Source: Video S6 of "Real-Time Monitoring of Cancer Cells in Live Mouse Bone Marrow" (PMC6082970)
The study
The authors set up two-photon imaging windows in living, anaesthetised mice, one over the marrow of the skull (calvarium) and one over a femur graft placed under the back skin, to follow cancer cells injected into a tail vein and the host cells around them.

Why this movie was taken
It looks at injected cancer cells and host myeloid cells together, in the early phase after the cancer cells enter the marrow. The matching figure panel is from the calvarial window. Red: MCF7-RFP, a human breast cancer line. Green: CX3CR1-GFP host cells, which the paper describes as monocytes and macrophages. The grey background is not explained; it may be second harmonic signal. Single panel, 120 frames; the printed clock runs from 00:00:00 to 01:59:00, about 1 min per frame. The scale bar in the frames reads 20 µm, although the caption says 50 µm, and the text numbers its videos inconsistently, so the match rests mainly on file name and colours.

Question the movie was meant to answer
How do the red and green cells behave, separately and relative to each other, over about two hours?

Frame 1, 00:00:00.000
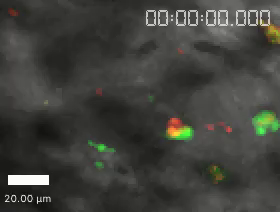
Living marrow is being filmed, probably in the skull, where bone encloses blood-forming tissue threaded by wide, thin-walled sinusoids. Circulating tumour cells can lodge in these slow vessels and may cross into the tissue. CX3CR1-GFP marks host monocytes and macrophages, which in other settings patrol vessels, probe their surroundings and engulf dying cells or debris. The movie asks whether RFP-labelled MCF7 cells and these phagocytes move, meet or stay together over two hours.

At the start, some already share the same place. Near the centre, a compact RFP body sits against a bright GFP cell with overlapping signal at their border, so they are touching, stacked in depth, or the host cell has taken up tumour material; one frame cannot decide. By the printed bar the pair spans only about 13 µm, small for an intact MCF7 cell plus a phagocyte, so the RFP body may be a fragment or a partial optical slice. Scattered RFP specks of a few micrometres are probably debris too. A larger, lobed GFP cell carries a little mixed signal, and two dimmer bodies show both labels, from ingested material or perhaps autofluorescence. A thin, elongated GFP cell looks stretched along a surface or vessel, though no vessel is labelled.

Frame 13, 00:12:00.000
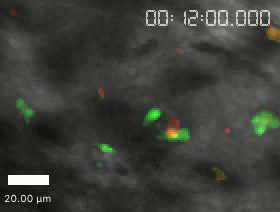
The resident phagocyte keeps hold of its tumour material while other GFP cells prove mobile, so this marrow is under active surveillance. Over 12 minutes the central pair stays together. Its GFP cell extends a short process on the side away from its bright end, and the overlap persists, favouring durable contact or uptake over a chance pass. The exposed RFP lobe dims, most clearly by 10 minutes. Transfer or digestion could do this, but nearby RFP specks fade too, so bleaching or a focus shift is as likely.

A second GFP cell emerges beside the pair, first as faint spots, then as an elongated body by 8 minutes. It then reorients, thickens and lies a few micrometres off the RFP lobe, probably having crawled up from another depth. Attraction to the tumour material is possible but unproven, since another GFP cell appears far from the pair. The thin GFP cell repeatedly stretches and shortens almost in place, as if probing, while the large lobed cell stays put, more like a resident macrophage.

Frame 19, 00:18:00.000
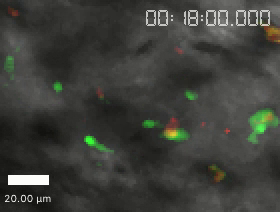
The newcomer phagocyte now appears to probe the tumour material instead of engulfing it. It sends a process toward the RFP lobe by 13 minutes, flattens, and meets the pair's edge in projection at 15 and again near 17 minutes. By 18 it has shrunk to a small body with a faint process still aimed at the pair, probably because most of it has left the imaged plane. The original host cell keeps its overlap with the RFP body, so touching by a second cell has not visibly removed material.

The other GFP cells move in different ways. One crosses about 7–8 µm per minute and leaves the field by 14 minutes, a pace resembling patrolling monocytes elsewhere. The thin cell, which I described as staying almost in place, now truly crawls: it stretches, then shifts its mass to one end, trailing a tail. The large lobed cell stays anchored but extends a process from 17 minutes. Two more GFP cells surface, neither heading clearly for the pair, so general surveillance explains this traffic as well as recruitment.

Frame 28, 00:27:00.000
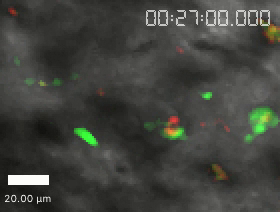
The host cell and its tumour material remain joined while surrounding phagocytes keep probing and crawling. By 20–21 minutes the exposed RFP lobe is bright again, so its earlier dimming was probably mostly a depth or focus change. The RFP beneath the host cell, however, has roughly halved since the start and has not recovered, so bleaching, or breakdown inside the host cell, stays possible there. From about 24 minutes the RFP body bends into a C, two lobes joined by a narrower bridge, so it is deformable or made of more than one piece. The GFP partner draws in its far end and rounds against it, consistent with firm contact or partial engulfment. The second phagocyte extends a faint process to the pair again near 24 minutes, then fades almost completely, probably leaving the plane without taking visible material.

The thin cell crawls in steps: it holds its head-and-tail shape, thins at 24 minutes, thickens, then advances about 4 µm in the last minute with its tail drawn in, moving away from the pair. The lobed cell stays anchored while its process changes length. Farther off, a small double-labelled speck appears at 24 minutes and travels about 5 µm by 27, perhaps debris carried by a phagocyte, though an autofluorescent granule in a moving cell is possible.

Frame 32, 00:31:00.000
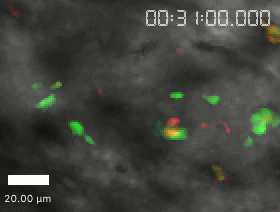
The host cell keeps its tumour material while more phagocytes enter the imaged layer. The central GFP and RFP signals still overlap broadly. The exposed RFP lobe flattens slightly by 31 minutes, but earlier rebounds make depth change likelier than digestion. A new GFP cell surfaces at 29 minutes and enlarges about 12 µm from that lobe. Its neighbour stretches, thins and turns but advances only about 3 µm, so neither shows directed recruitment.

Near the double-labelled speck, another GFP cell appears at 28 minutes, brightens, then elongates and turns. Beside it, the speck shifts about 3 µm toward a small, nearly stationary GFP spot, which also gains RFP signal. By 31 they look like one body, perhaps a phagocyte gathering debris or one particle-laden cell moving through the plane.

The thin cell builds a broad head away from the pair but its tail lags, joined by a narrowing neck. It is probably squeezing through a gap or has part of its neck out of plane; this does not establish fragmentation.

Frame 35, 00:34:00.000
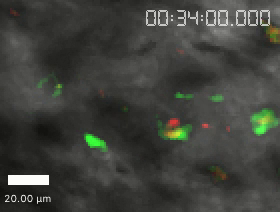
The thin phagocyte reverses its polarity. What I called its lagging tail becomes the front: by 32 minutes it has swollen and bent, then the old head empties through the neck, and by 34 the whole cell is a compact body almost 10 µm back along its axis. The lobes were therefore one intact cell, probably squeezing through a gap. It is now nearer the pair but still almost 40 µm away, so the turn could simply be back-and-forth patrol.

Beside the double-labelled speck, the GFP cell stretches until it meets it at 32 minutes, then dims. By 34, faint GFP arcs curve around a roughly 10 µm dark space with the speck on the rim, perhaps thin processes around an unlabelled cell or small vessel.

At the pair, the host cell rises on both sides of the persistent RFP lobe like a shallow cup, suggesting partial engulfment, though there is no closure. The two GFP cells nearby send thin processes toward each other at 32 minutes, then dim without approaching the RFP lobe.

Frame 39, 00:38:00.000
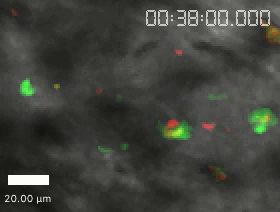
The roaming phagocyte near the double-labelled speck now separates from it. By 36 minutes the faint arcs have given way to a compact GFP body, probably one cell drawing its thin processes together, though another cell could have surfaced. It trails a tail at 37 and rounds up about 14 µm from the speck by 38. The speck stays put and keeps both signals. It had travelled about 8 µm before settling, so it was probably carried in or by another cell, and may have been dropped or lie in one that paused.

The thin phagocyte keeps its reversed polarity: it extends a new front at 35 minutes, pours its mass through a neck at 36 and draws in its rear at 37. It then dims to a sliver, probably diving out of plane. Its roughly 5 µm advance is toward the pair, but it is still over 30 µm away.

The host cell briefly extends a side process at 35–36 minutes, then rounds up with the RFP lobe nested against it. Contact remains firm, with no closure. About 17 µm away, what had been a thin RFP speck grows into an RFP body of about 20 µm², probably tumour material rising into the plane or gathering, and no GFP cell touches it. One of the two GFP neighbours fades away; the other thickens, then thins, without approaching.

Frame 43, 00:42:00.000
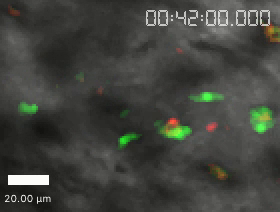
The phagocytes advance by reaching through the tissue and then pouring their bodies after the front, and this brings the thin cell closer to the tumour-bearing pair. At 39 minutes faint GFP links its fading sliver to a small spot ahead. The sliver vanishes as the spot brightens by 41, and by 42 a new process points at the pair, its tip about 10 µm from the host cell's edge. That spot was therefore probably the cell's front, so I overstated its distance at 38. Approach fits recruitment, but earlier reversals leave patrol possible.

The roaming phagocyte moves similarly but away from the double-labelled speck, stretching thin at 40 and regathering about 10 µm away by 42. Another GFP cell briefly brushes an RFP speck at 39–41 and leaves it behind. The pair's closest GFP neighbour lengthens into a 16-µm spindle, running past rather than clearly toward the RFP lobe.

The host cell keeps its RFP body but flattens beneath it, so the cup has not advanced toward engulfment.

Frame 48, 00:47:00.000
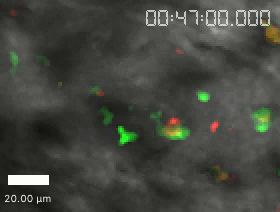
The host cell now extends a new process while still holding its tumour material. From 45 minutes, faint GFP rises beside the RFP lobe, and by 47 it is about 8 µm tall and forked. It leans away from the lobe rather than over it, so this looks more like exploration than closure of the cup. A dim cell at another depth could also explain it. The broad mixed signal and exposed RFP lobe persist.

The thin cell's approach stalls. It gathers, reaches toward the pair at 45, then becomes three-pronged, gaining an arm toward a GFP body that has surfaced nearby. Its body hardly advances, weakening the case for recruitment. The spindle also stays put: it shortens at 43, briefly trails a tail toward the pair, then rounds up.

In contrast, the roaming phagocyte stretches to nearly 20 µm and apparently moves about 24 µm, its broken outline probably parts leaving the plane. Another faint GFP cell shifts against an RFP speck without visible uptake.

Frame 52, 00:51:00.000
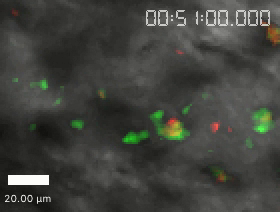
Two phagocytes now reach toward the tumour-bearing pair from opposite sides, so local attraction looks more plausible than it did at 47 minutes. The thin cell gives up its three-pronged shape and becomes a spindle by 48, its front advancing about 5 µm to within 3–4 µm of the host cell. It then halts and thickens without touching. The cell that had rounded up near the RFP lobe extends a process toward it at 50; by 51 its main visible signal lies about 10 µm closer, with only a faint remnant behind. Chance patrol remains possible, and other GFP cells farther off keep shifting without converging.

The host cell feeds its side process, which brightens and swells at the tip but stays joined to the body, so it is probably a true protrusion rather than a separate dim cell. On the lobe's other flank, mixed signal climbs higher from 48 and leaves a smaller pure-RFP cap. The host cell may be wrapping further around its cargo, although stacking in depth could look the same.

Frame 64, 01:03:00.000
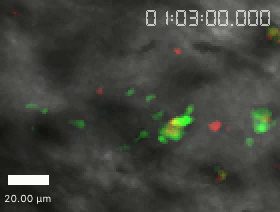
A second phagocyte now reaches the tumour material, strengthening the case for local attraction. By 53 minutes the cell that had approached the RFP lobe extends a thin process to its flank. At 55–56 GFP overlaps nearly the whole RFP body, and by 57 a longer arm broadens against it. The arm pulls off as a hook at 59, reconnects as a loop around the host cell's side at 61, and by 63 a bright GFP mass about 10 µm long lies across the lobe, trailing a tail. The cell probably anchored a probing arm, then poured its body along it. Because the RFP cap was exposed again at 59, I would not call the earlier overlap true closure; stacking remains possible.

The host cell's opposite process thins to faint remnants. The thin cell stays 1–3 µm short and dims, and a nearby RFP body attracts nobody, so any cue is selective.

Farther off, an RFP speck that GFP processes had touched since about 47 minutes loses their signal from 57 and keeps its RFP, so that GFP belonged to passing cells. The double-labelled speck is a separate object about 20 µm away, and it has faded by 54.

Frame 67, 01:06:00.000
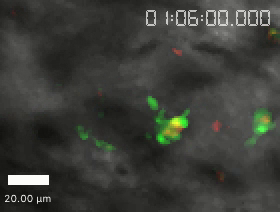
The second phagocyte settles onto the tumour material instead of making another brief touch. Its bright body shortens from about 10 µm into a compact mass, its trailing process thins, and its overlap with the RFP lobe grows. It has probably drawn its body in around an adhesive contact. Uptake is possible, but some RFP is exposed between it and the host cell at 66 minutes, so the cargo is not enclosed.

On the opposite flank, what I called faint remnants of the host cell's process become a curved, then forked arm joined to the pair. Beyond it, two GFP spots give way to one bright body that elongates toward the arm's tip, leaving a gap of 2–3 µm. It may be a third cell arriving, so those remnants were perhaps partly its own.

Recruitment remains selective: the thin cell rounds up and fades without touching, another leaves the field, and two stretched GFP bodies align farther off. The lobed macrophage stays anchored but extends a process to a nearby GFP spot.

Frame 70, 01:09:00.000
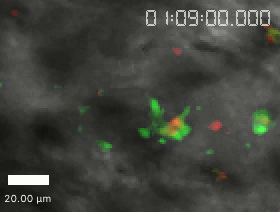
The phagocyte on the tumour material is still remodelling its contact, so I called it settled too soon. From 67 minutes its GFP mass clears the top of the RFP lobe and its trailing process lengthens, then thins by 69. GFP brightens along the lobe's lower flank as the cap becomes exposed again. It probably slid around the surface without enclosing or visibly removing material. However, the host cell's bright end shrinks to a small spot over the same minutes, so host cytoplasm flowing beneath the lobe could produce the same shift.

The third cell closes its gap: it reaches out as a thin arm at 67, joins the host cell's flank in projection by 68, and thickens by 69. Another GFP body brightens and enlarges about 5 µm from the pair, probably rising into the plane. This clustering strengthens the case for local attraction, though the neighbouring isolated RFP body still gathers no phagocyte.

The lobed macrophage withdraws its process, while the two aligned bodies briefly merge, then condense, suggesting one stretched cell.

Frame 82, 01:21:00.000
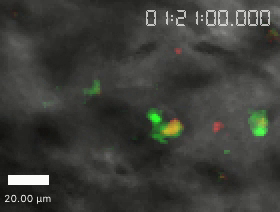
The phagocytes now sort themselves: one secures its contact with the tumour material, while another loses interest. The third cell thickens beside the host cell by 75–77 minutes, thins into branched threads at 79, then gathers into a compact, bright body joined to the pair by 81, probably drawing itself in along an anchored arm. The nearby GFP body I counted as clustering instead retreats about 7 µm by 73, stalls and fades, weakening that part of the case for attraction.

On the far flank, GFP climbs from beneath the RFP lobe, then overlaps it until little pure RFP remains at 79. The RFP body itself stretches toward this flank, from about 12 to 14 µm long by 74–78, so the second phagocyte may be tugging on or wrapping the cargo. A small RFP cap returns by 81 as the flank mass disappears. Several distant bodies dim then too, so a depth shift may contribute, and enclosure remains unproven.

Farther off, a GFP cell reaches the lone RFP speck by 76–77. At 81 it has shifted, leaving faint RFP at its edge, so contact is clearer than uptake. The isolated RFP body still attracts nobody.

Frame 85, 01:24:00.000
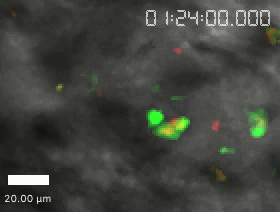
The phagocytes tighten their grip on the tumour material, while another cell touches debris and leaves it. The third cell swells and brightens, still joined to the host cell, briefly stretches away at 83 minutes, then rounds into a body about 8 µm wide by 84. It has probably gathered its mass at an anchored contact, though the link now looks thin. The host cell draws in the ragged extension beneath the pair by 82.

On the far flank, GFP returns at 83 and brightens, leaving only a sliver of pure RFP between two mixed regions. RFP reaches into this new arm, making the RFP body about 15 µm long. The second phagocyte may have come back, or the host cell may be extending around its cargo. Mixed signal in this flank fits wrapping, uptake or pulling, but two double-labelled bodies elsewhere brighten too, so depth could contribute.

Farther off, the GFP cell withdraws from the lone RFP speck, which stays behind, arguing against complete uptake. Beyond it, a small GFP spot gains RFP signal at the place where the earlier double-labelled speck had rested, so that particle may have returned to the plane; nothing shows material moving there.

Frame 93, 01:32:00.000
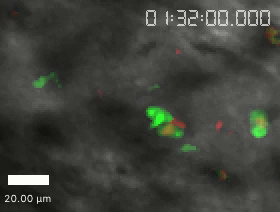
The third phagocyte leaves its contact and then comes back, so the grip I described as tightening was temporary. At 85 minutes it extends a tail away from the pair; by 87 its round body has emptied into a thread, with a bright GFP spot about 12 µm out. Forked threads still reach the host cell at 89, and by 91–92 a large two-lobed body abuts it and the RFP lobe. It probably explored while tethered, then poured its mass back, though movement in depth could contribute.

On the far flank, the mixed arm shrinks by 87 and is gone by 88. The spur of RFP inside it goes too, shortening the RFP body from about 15 to 12 µm and leaving a bare lobe on that side. The cargo was therefore probably pulled out and let go, or left the plane, rather than enclosed. A fourth GFP cell, a spindle, crawls about 18 µm, passing the isolated RFP body to come within roughly 4 µm of the host cell, which again favours selective attraction.

Farther off, a GFP cell crosses about 25 µm away from the lone RFP speck. It is probably one cell, although about 12 µm of that falls in a single minute. The double-labelled spot in its path disappears by 89, but the cell shows no RFP, so uptake is unsupported.

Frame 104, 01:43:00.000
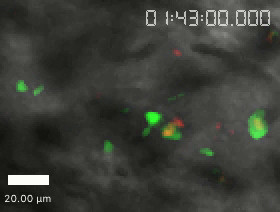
The third phagocyte re-engages the tumour material, then lets go while the original host cell keeps it. At 94 minutes the third cell is many-pronged; by 95–96 a bright lobe spreads along the top of the RFP lobe, and by 98 it has drawn its mass into one large body against the pair. Release follows: the link narrows by 101, and by 103 the cell is compact, about 1 µm clear, with a tail pointing away. The mixed signal and RFP lobe stay behind, so the overlap belongs mainly to the host cell, and the visitor has removed no visible cargo.

The fourth cell keeps coming. By 95 its body lies just below the pair, joined to the host cell by a short GFP arm, although the host cell could have sent that arm out. It fades at 96–98, GFP touches the pair's lower side again at 99–101, and a body, probably the same cell, lies about 12 µm away by 103. Visitors thus seem to inspect and leave, which fits weak local attraction or frequent patrol better than stable recruitment. Meanwhile the isolated RFP body shrinks to small specks by 100 without any GFP contact, probably sinking out of the plane or breaking up.

Farther off, the roaming cell stretches, bends, then appears as two spots, probably one cell whose thin bridge left the plane.

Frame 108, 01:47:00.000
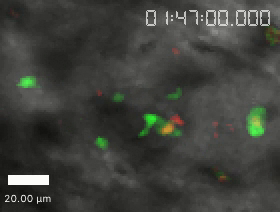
The third phagocyte reconnects with the tumour-bearing pair, so its release at 103 minutes was another pause in repeated probing. Its body stays only about 1 µm off through 105 minutes. By 107 its bright head has shrunk, while a dim GFP arm bridges to the host cell's mixed region and the tail on the other side lengthens. Cytoplasm probably flows from the body into both processes, although the host cell could have sent out the bridge. The host cell keeps its cargo, but the RFP has drawn out into two parts, the mixed region and the bare lobe, now about 6 µm apart and joined by a thin RFP bridge. Tumour material may be stretching, or the part between may have left the plane.

The roaming phagocyte confirms that its two spots were one cell: a curved bridge joins them at 104, the mass gathers at the end nearer the pair by 105, then shifts back and rounds up by 107.

The body I took for the fourth cell fades by 105, probably leaving the plane. A larger GFP cell rounds up about 30 µm from the pair, and another surfaces and drifts about 4 µm toward an RFP speck without touching it, so general surveillance continues.

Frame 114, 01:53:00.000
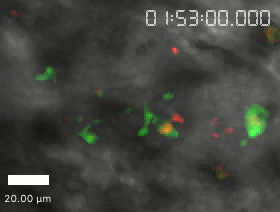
The third phagocyte stays tethered to the tumour-bearing pair but trades its compact body for branches. Its head swells against the link at 108 minutes, alternates between stretched and rounded, and by 113 has thinned into a three-armed shape, with one arm still reaching the host cell. It probably redistributes cytoplasm among competing protrusions, which would explain contact without net travel. The host cell keeps its mixed signal and RFP lobe, with no visible transfer.

I said the drifting GFP cell did not touch its RFP speck; now GFP appears at the speck's edge by 110 and remains there through 113. The cell's body has faded, so this is probably one of its processes; uptake is not shown.

Two distant phagocytes crawl by reaching, then shifting mass: one moves about 6 µm away from the pair and forks, the other about 10 µm broadly toward it. The anchored lobed macrophage broadens, and a small GFP spot surfaces near its lower end, either its own process or a visitor.

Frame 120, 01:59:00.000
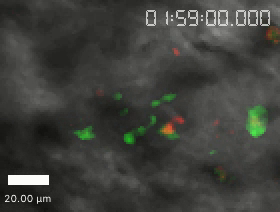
The third phagocyte finally pulls its mass away from the tumour-bearing pair. It bunches into a triangle beside the host cell at 115 minutes, while a GFP spot already lies ahead, probably its new front. By 116 an arm joins that side and the body pours along it. At 119 the rounded head is almost 20 µm from the pair's mixed region, with a beaded thread trailing to within a few micrometres of the host cell. The host cell keeps its RFP material, so this visitor has removed nothing visible.

The GFP at the distant RFP speck comes and goes, and the speck is left alone, so again there is contact without shown uptake. The spot below the lobed macrophage joins it at 115–116 and is then withdrawn, so it was probably its own process.

Over two hours, the centre of the pair's tumour material shifts only about 2 µm, but the material changes from a compact body into a longer, two-part form. Phagocytes repeatedly inspect it and leave; one host cell holds on, with complete engulfment unproven.

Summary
In this marrow, mobile CX3CR1-GFP phagocytes survey the tissue around RFP tumour material that stays in place but changes shape. They send out a thin process, pour the cell body after it, and often reverse. One host cell overlaps an RFP body from 0 minutes, and by 34 it cups it. The thin cell stalls about 3 µm from the host cell at 51 minutes. A second phagocyte lies across the RFP lobe at 63. A third reaches the pair at 68–69, rounds up against it at 84, and alternates between letting go and reconnecting (92–113). A fourth seems to touch it at 95 and 100. By 119 the third cell's head is almost 20 µm away, trailing a thread back. Visitors remove no visible cargo, and RFP exposed at 88 and 119 argues against lasting full enclosure. The RFP body meanwhile goes from compact (about 11 by 9 µm) to a two-part form about 14 by 6 µm, and its centre moves only about 2 µm. A lobed GFP cell carrying mixed signal stays anchored, more like a resident macrophage. The RFP bodies are smaller than the MCF7-RFP cells in the same study's culture movie, so they are probably fragments or partial optical sections.

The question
The movie answers partly. Separately, RFP material hardly travels, although it deforms and some of it enters or leaves the plane, while many GFP cells crawl, reshape and leave, and a few stay. Relative to each other, one GFP–RFP association lasts the whole movie, and other phagocytes make repeated, temporary contacts (63, 84, 92, 95, 98 and 107 minutes), with withdrawal visible at 103 and 119. Weak local attraction is plausible. Marrow macrophages do engulf dying cancer cells in culture (PMC9737180), but here uptake, killing and transfer are not shown, because stacking in depth can mimic overlap. Nor can the movie show whether the RFP bodies are living cells or lie inside vessels. Some GFP cells could also be osteoclast precursors, which express CX3CR1 (PMC9549724).

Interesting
1. Phagocytes crowd the host–tumour pair and ignore an RFP body about 20 µm away. GFP fills on average 16% of the ring 7–12 µm from the pair, against 2% around random points and under 1% around the isolated body. The host cell, or exposed "eat-me" signals, may attract them. Confidence is low to moderate: this is one field, a few cells return repeatedly, and the host cell's own processes count in the ring. Compare visit rates with simulated tracks, label phosphatidylserine, and block candidate chemokine receptors.

2. The pair's RFP reaches into a neighbouring GFP arm at 84–86 minutes, making it about 15 µm long, and shortens to 12 µm when the arm goes at 88. By 108 a bare lobe and the part under the host cell are about 6 µm apart, joined by a thin bridge. Phagocytes may be pulling on soft tumour material, or the tumour cell may be deforming itself. Confidence is high for the shape change in projection, low for its cause. Full z-stacks, a membrane label and a pH-sensitive cargo dye would separate pulling, uptake and movement in depth.

3. Double label does not always mean eaten tumour. Two stationary double-labelled bodies fade to about a third in both signals over two hours, while the lobed macrophage stays bright, so bleaching of autofluorescence or a local depth change may explain them. In another tissue macrophage, microglia, lysosomal autofluorescence mimics engulfed material and can be bleached away (PMC10624656). A smaller double-labelled speck instead travels about 8 µm at 24–29 minutes and then rests, as if carried by a cell. It is distinct from an RFP speck about 20 µm away that phagocytes touch and leave. Confidence is moderate for the behaviour, low for identity; spectral imaging and uninjected mice would test this.

